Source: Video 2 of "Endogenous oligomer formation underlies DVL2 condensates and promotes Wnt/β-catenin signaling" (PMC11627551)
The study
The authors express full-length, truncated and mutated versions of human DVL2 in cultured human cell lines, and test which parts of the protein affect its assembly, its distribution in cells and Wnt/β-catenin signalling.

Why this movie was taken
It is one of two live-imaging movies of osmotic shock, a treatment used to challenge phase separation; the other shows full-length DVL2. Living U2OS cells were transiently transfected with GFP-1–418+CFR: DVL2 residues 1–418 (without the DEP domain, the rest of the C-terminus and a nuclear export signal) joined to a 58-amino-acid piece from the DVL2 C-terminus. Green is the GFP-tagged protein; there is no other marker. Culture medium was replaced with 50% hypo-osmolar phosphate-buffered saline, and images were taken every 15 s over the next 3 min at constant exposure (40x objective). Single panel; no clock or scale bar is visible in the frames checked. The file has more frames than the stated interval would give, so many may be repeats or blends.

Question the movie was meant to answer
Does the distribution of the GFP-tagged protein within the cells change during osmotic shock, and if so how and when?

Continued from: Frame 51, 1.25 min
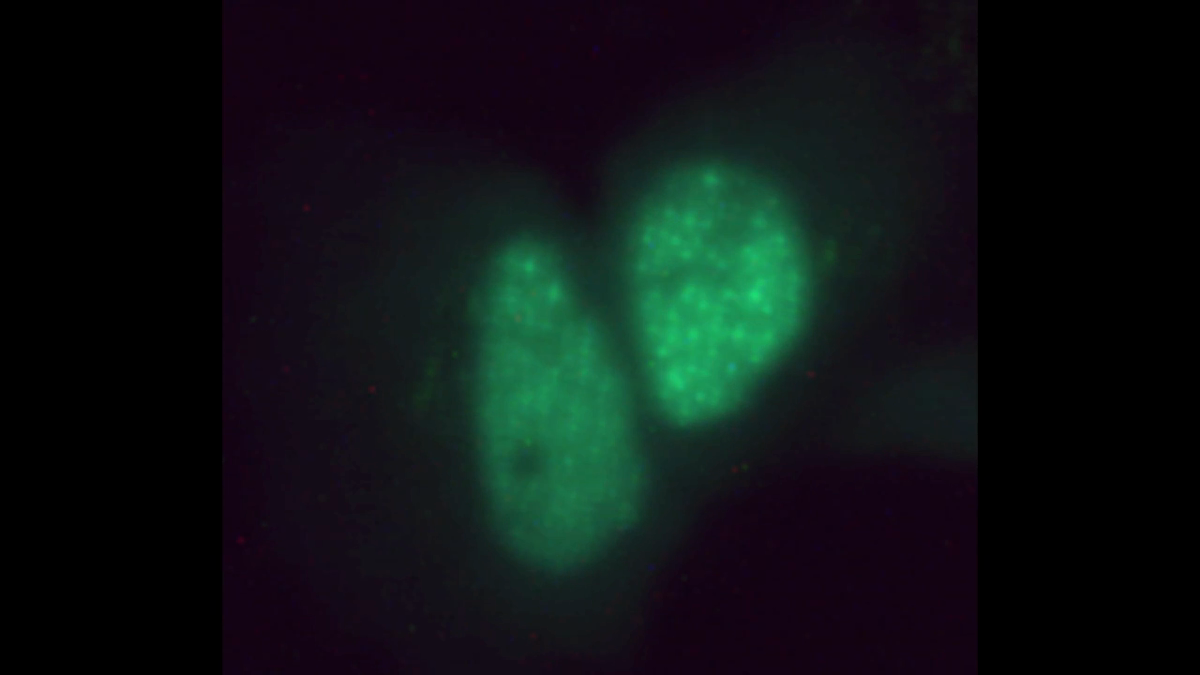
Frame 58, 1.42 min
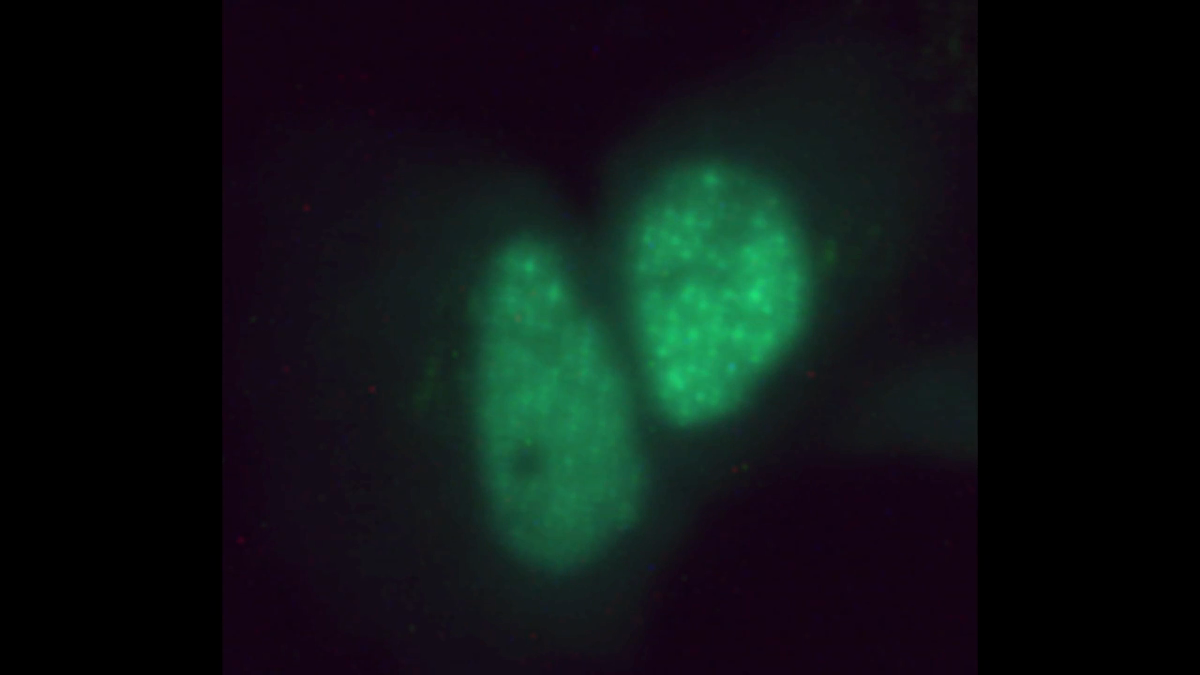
GFP-1–418+CFR shows no visible change over these 10 seconds: the rounded specks in the rounder nucleus and the two spots at the tip of the longer one neither brighten, merge nor move, the pool between them does not dim, and the cytoplasm stays faint. Neither nucleus changes size. Specks this small would normally jostle a little in a living nucleus, so this is probably the 1.25 min exposure held, not a sign that the specks have stabilised.

The hold does show that the more separate specks were not a passing blend of two exposures. It adds nothing on whether they are residues slowly losing protein, which I favour, or have come into view through a change of nuclear level. Residues should lose contrast in the next distinct exposure while keeping their places and their width; a shift in level should broaden them or replace them with others. Only growth of the same specks at the pool's expense would revive the idea of reassembly.

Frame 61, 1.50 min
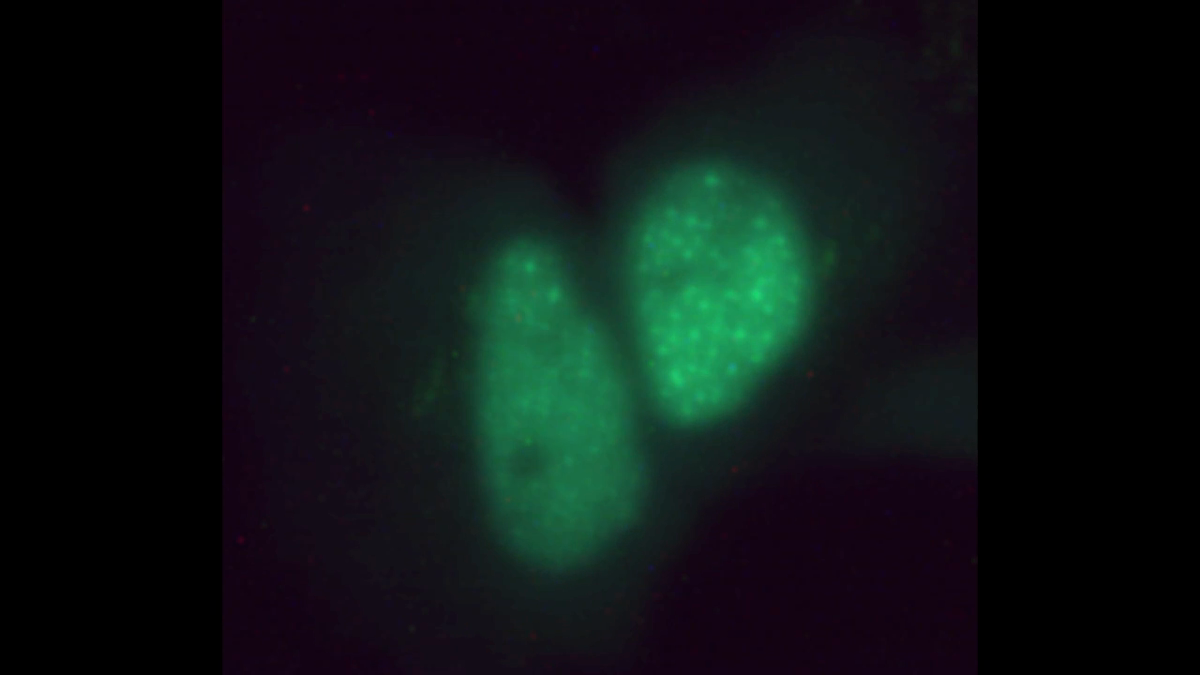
GFP-1–418+CFR keeps evening out around its specks: in this new exposure those in the rounder nucleus look like more discrete, rounded dots because the pool between them is smoother. Nearly all keep their places from the previous exposure, so they are probably real, slow-moving assemblies rather than passing fluctuations in a diffuse pool.

The specks are easier to see but no brighter; they rise slightly less above the pool than before, so reassembly is not supported. In the longer nucleus the two tip spots persist, equally compact, while the rest evens out further and few other specks emerge. More assemblies survive in the nucleus with more protein, as expected if survival depends on concentration. The probable nucleolus blurs again, so a change in nuclear level remains possible. Any residual condensate is small: most protein stays dispersed over a minute after the collapse. Neither nucleus clearly changes size, and the cytoplasm remains faint.

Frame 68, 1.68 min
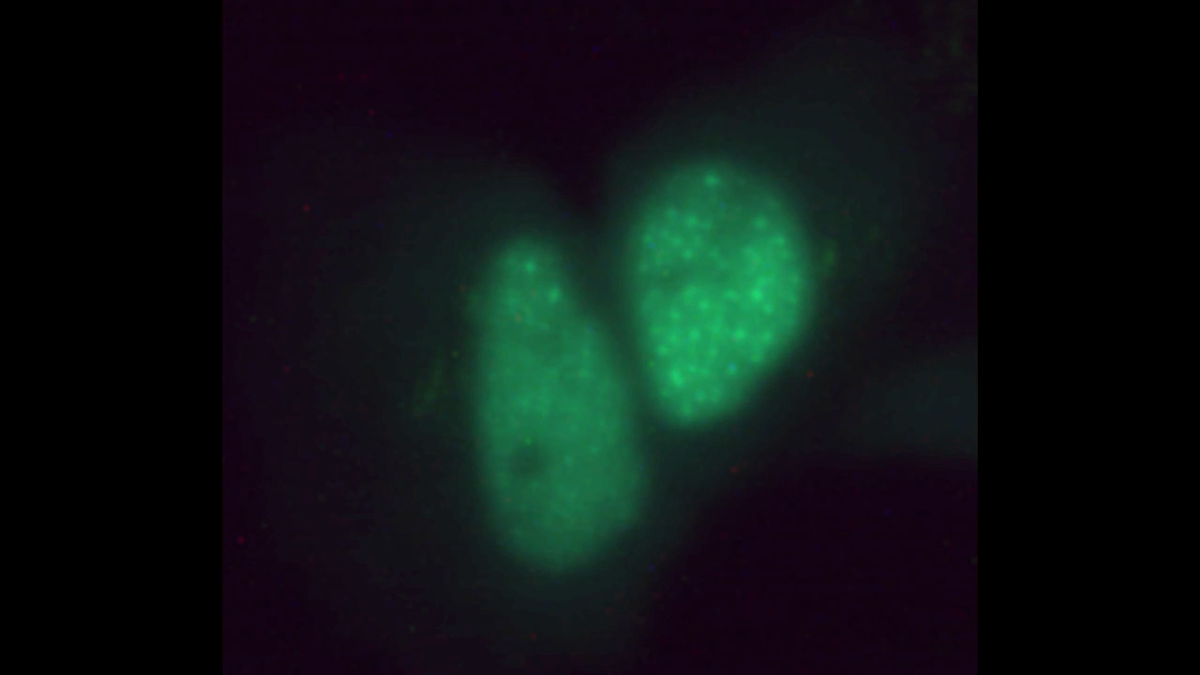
GFP-1–418+CFR shows no visible change over these 11 seconds: the discrete specks in the rounder nucleus and the two tip spots in the longer one keep their places and brightness, the pool around them does not dim, the probable nucleolus still excludes the protein, and the cytoplasm stays faint. Neither nucleus changes size or shape. As in the earlier static stretches, this is probably the 1.50 min exposure held, so it cannot show whether loss from the specks has slowed or stopped.

The hold does confirm that the more discrete specks belong to that exposure rather than to a blend. It also means their steady positions here are no evidence of stability; only their persistence from earlier distinct exposures counts. Residual assemblies slowly losing protein remain the likeliest reading, and a shift in nuclear level stays open. Growth of the same specks at the pool's expense in the next distinct exposure would argue for regrowth instead.

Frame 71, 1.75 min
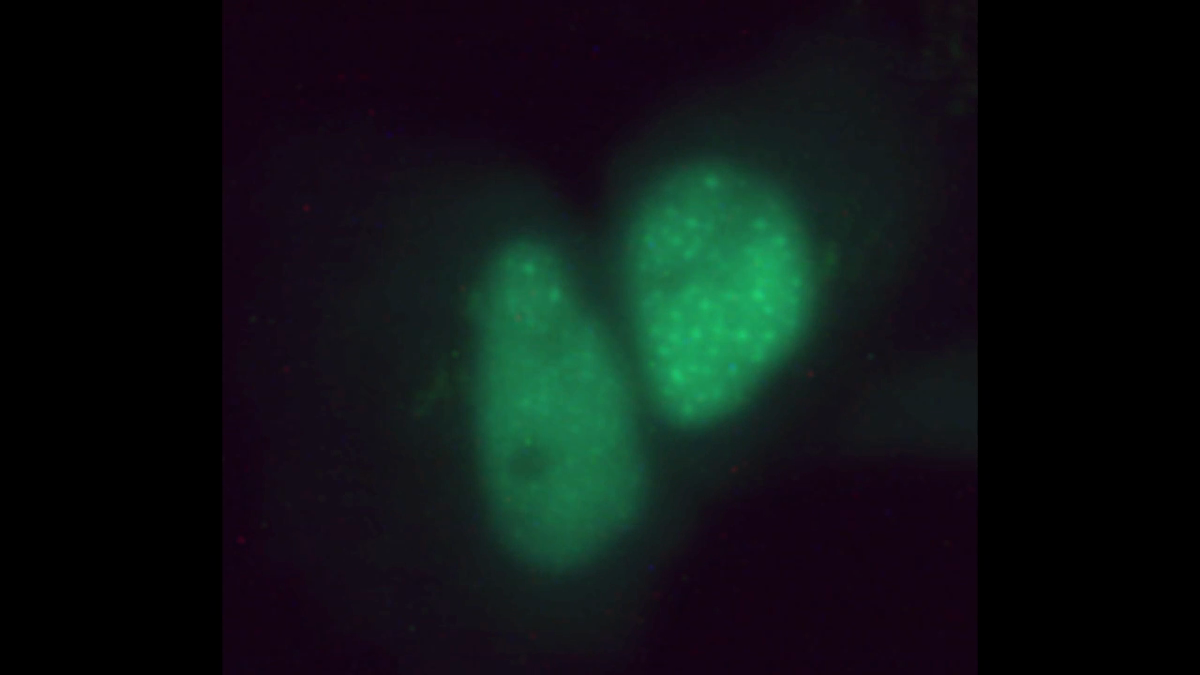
GFP-1–418+CFR is not regrowing its condensates. In this new exposure the same specks in the rounder nucleus keep their places but lose about an eighth of their contrast, and several of the fainter ones are barely visible. The two spots at the tip of the longer nucleus also persist but dim, while the rest of its pool is nearly uniform. The test I set at 1.68 min therefore fails, since the specks have not grown. They are best read as small residual assemblies, exposed as the surrounding mottling evened out and still losing protein.

Focus drift is a weak explanation for the tip spots, which dim without broadening. Bleaching is weak too: the pool dims by only 1–2%, far less than the specks. The probable nucleolus still excludes the protein but has become much fainter since dispersal, either through blur or because more out-of-focus protein lies above and below it. The rounder nucleus, narrowed at first, is a few per cent broader than at its narrowest, which could be early swelling or simply softer edges. The cytoplasm stays faint, so dispersal remains within the nuclei, with no sign of recovery about 1.5 min after the collapse.

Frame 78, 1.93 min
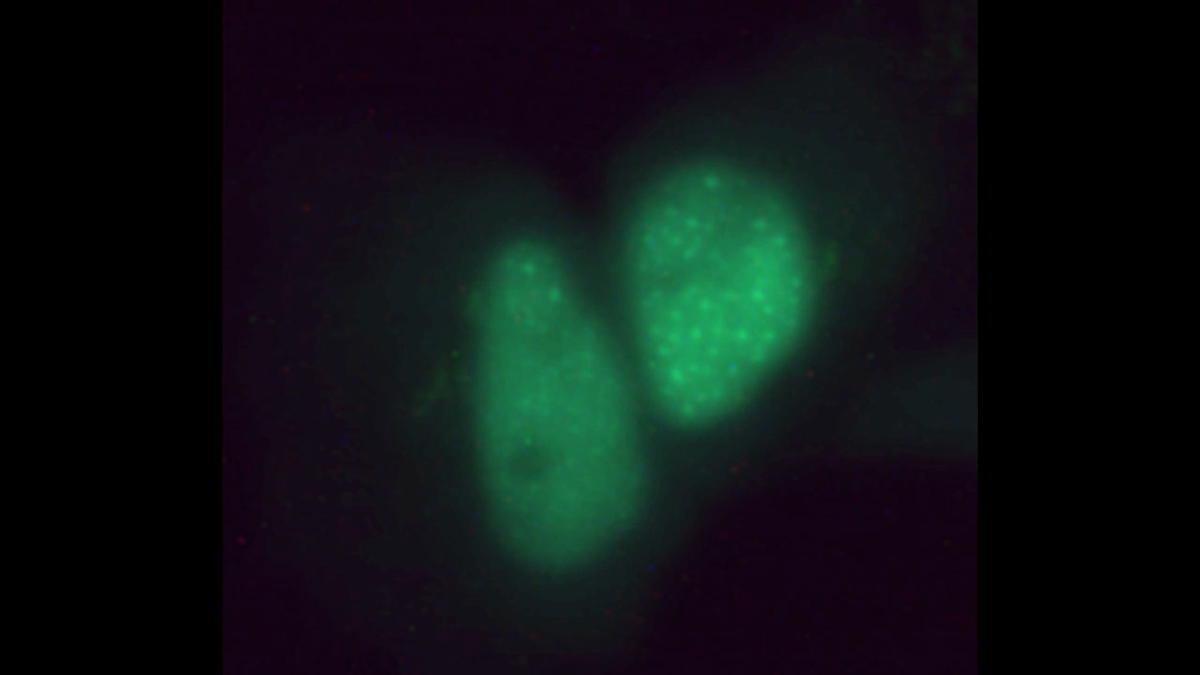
GFP-1–418+CFR shows no visible change over these 11 seconds. The specks in the rounder nucleus and the two tip spots in the longer one keep their places and brightness, the pool between them stays even, the probable nucleolus still excludes the protein, and the cytoplasm remains faint. Neither nucleus moves or widens. This is probably the 1.75 min exposure held, so it says nothing about whether the specks are stable, shrinking or growing.

The hold does show that their weaker contrast was not a passing blend. Many dots remain distinct in the rounder nucleus, so the residual assemblies are fading rather than gone. Most of the protein remains dispersed within the nuclei.

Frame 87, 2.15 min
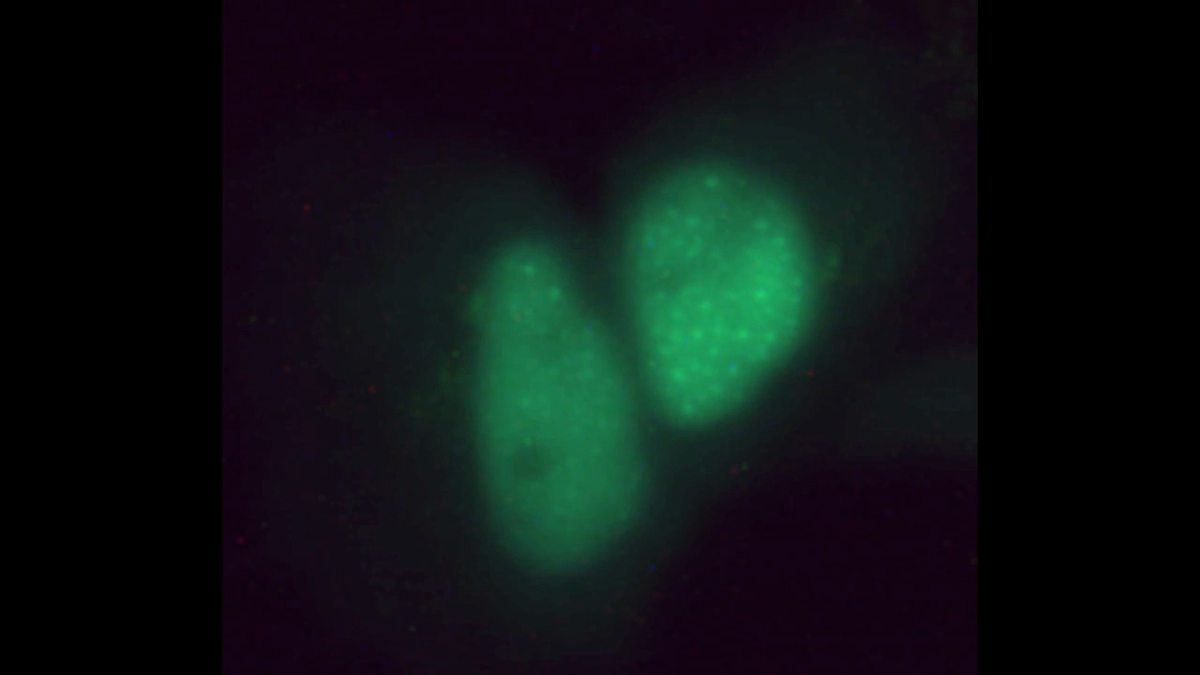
GFP-1–418+CFR keeps leaving its last small assemblies: in this new exposure most specks in the rounder nucleus hold their places but lose roughly another eighth of their contrast, and several are barely distinguishable from the pool. The step comes early in the interval, and the later seconds look like another hold. In the longer nucleus the two tip spots stay compact but weaker, in a nearly uniform pool.

This further fading step fits residual assemblies slowly losing protein. They may be slower because they hold more tightly bound protein or are anchored to nuclear structures, which would also explain their fixed positions. Focus drift probably softens the nuclear borders, but the tip spots dim without broadening, which argues against blur as the cause of their loss.

The broad bright and dim regions of the rounder nucleus persist as the specks fade, so nuclear architecture or thickness probably sets them. Its outline continues to broaden very slightly, which could be slow swelling or softer edges, while the longer nucleus barely changes. The cytoplasm gains no clear signal.

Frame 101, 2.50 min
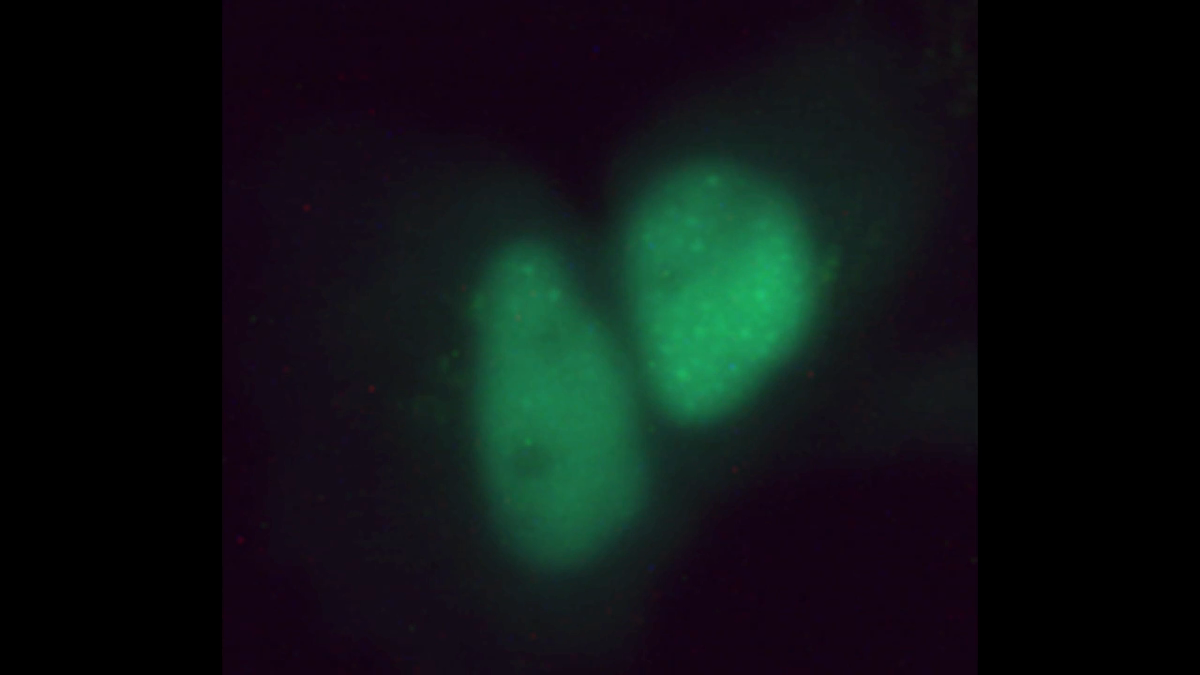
GFP-1–418+CFR continues to leave its residual assemblies in the rounder nucleus, where the specks weaken in two steps across two further exposures to roughly two-thirds of their contrast at 1.93 min. Many dots merge into the pool, although dozens can still be made out, and a few near its two ends stay distinct. The two tip spots in the longer nucleus remain in place but dimmer.

The specks have now lost contrast in every exposure since 1.25 min, so reassembly is very unlikely. The pool dims by only a few per cent, and the cytoplasm dims slightly with it, as slow bleaching would produce, so bleaching alone cannot account for the much larger loss from the specks. They probably release their protein into the pool, but so little remains in them that the gain would be hard to see. The nuclear borders soften slightly, so focus drift may exaggerate the loss.

The fast collapse followed by this slow tail suggests mostly weak contacts plus a minor, more tightly held fraction. The broad brighter band persists without its specks, as nuclear thickness or architecture would predict. The rounder nucleus is slightly broader than a minute earlier, by about 3–4% in area, which may be slow swelling or partly softer edges; its pool would dim a little for the same reason. The cytoplasm gains no signal.

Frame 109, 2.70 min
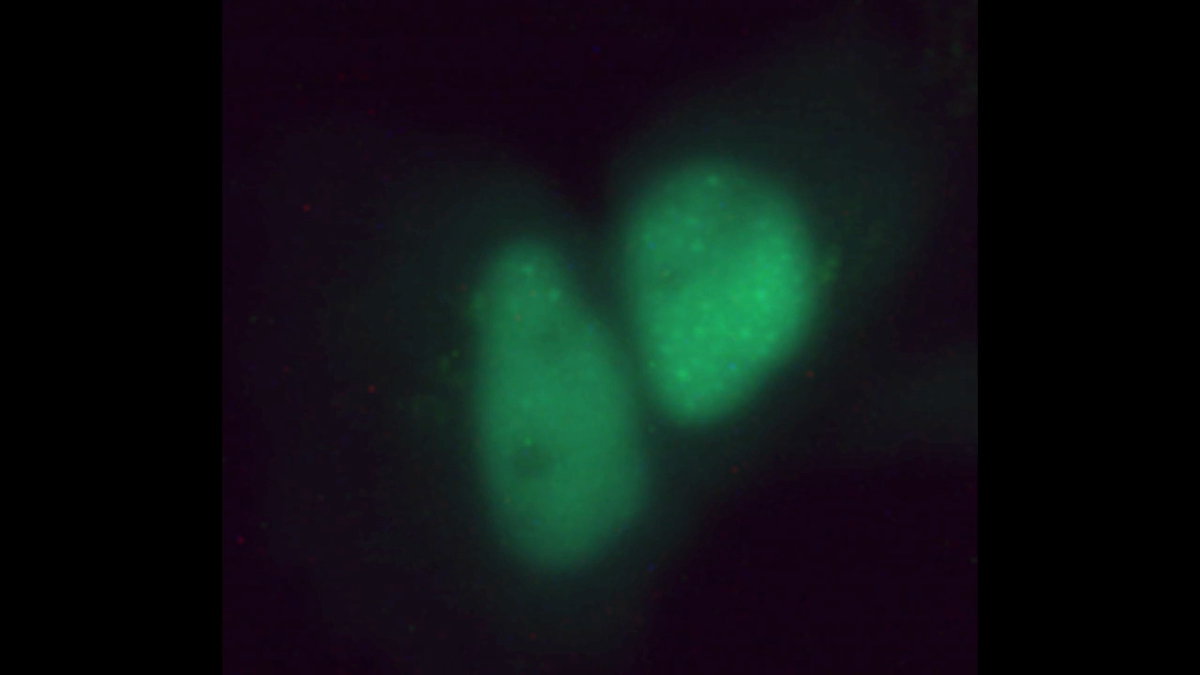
GFP-1–418+CFR shows no clear change over these 12 seconds. The small residual assemblies in the rounder nucleus and the two tip spots in the longer one keep their places and brightness, the pool around them stays even, and the probable nucleolus still excludes the protein. This is probably one exposure held again, so it cannot tell us whether the slow loss has ended.

Many faint dots remain distinguishable in the rounder nucleus, so a minor assembled fraction persists more than two minutes after the main collapse. It may be held by tighter contacts or anchored to nuclear structures, or dilution may have left the protein just concentrated enough to keep small assemblies. The starting condensates have not returned, the cytoplasm gains no signal, and neither nucleus changes size during the hold, so the protein remains mostly dispersed within the nuclei, with no sign of recovery.

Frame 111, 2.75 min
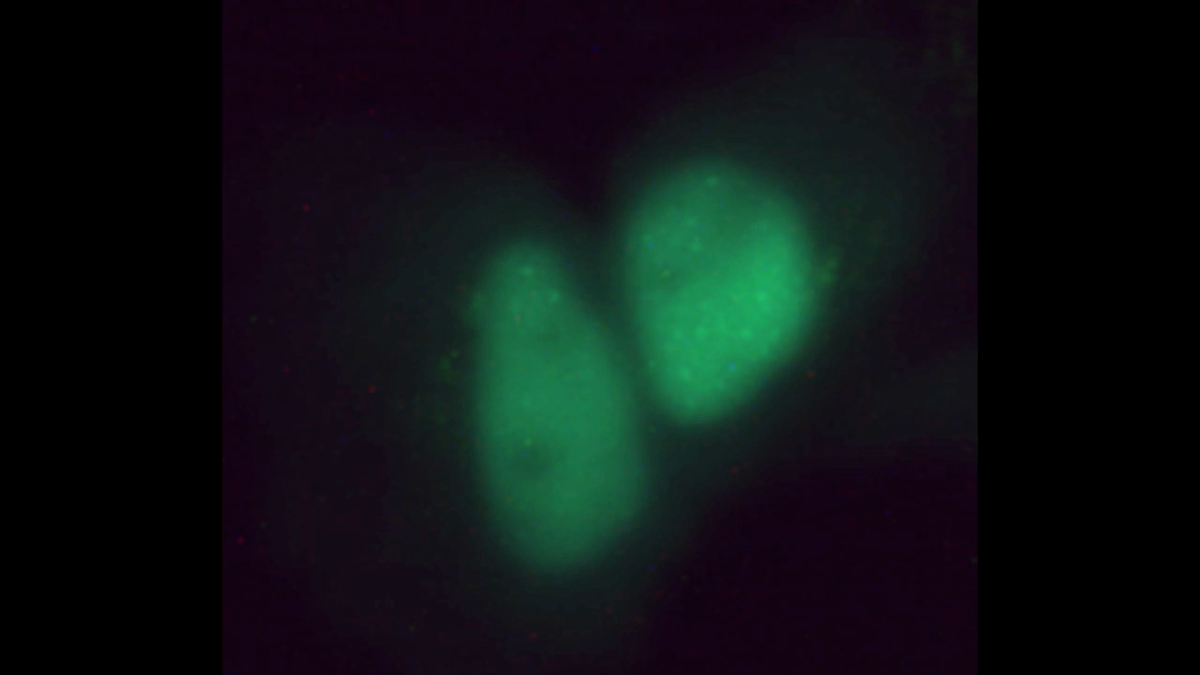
GFP-1–418+CFR loses a little more from its residual assemblies in this new exposure. Most dots in the rounder nucleus, including the brighter one near its narrower end, dim and spread into the surrounding pool, and the two tip spots in the longer nucleus persist but weaken slightly. The slow loss that might have ended by 2.70 min therefore probably continues, with the protein joining the pool. The faint outline of the probable nucleolus is essentially unchanged in this step, so further blur is not the whole explanation, though a slight change in nuclear level could still contribute.

A handful of fixed pinpoints like those outside the cells also lie over the nuclei and are probably detector noise. They are far fewer than the dots, most of which have kept their places relative to one another through several exposures and so are real structures.

The cytoplasm gains no signal. The rounder nucleus broadens by less than 1% in this step, so dispersal persists within the nuclei without recovery.

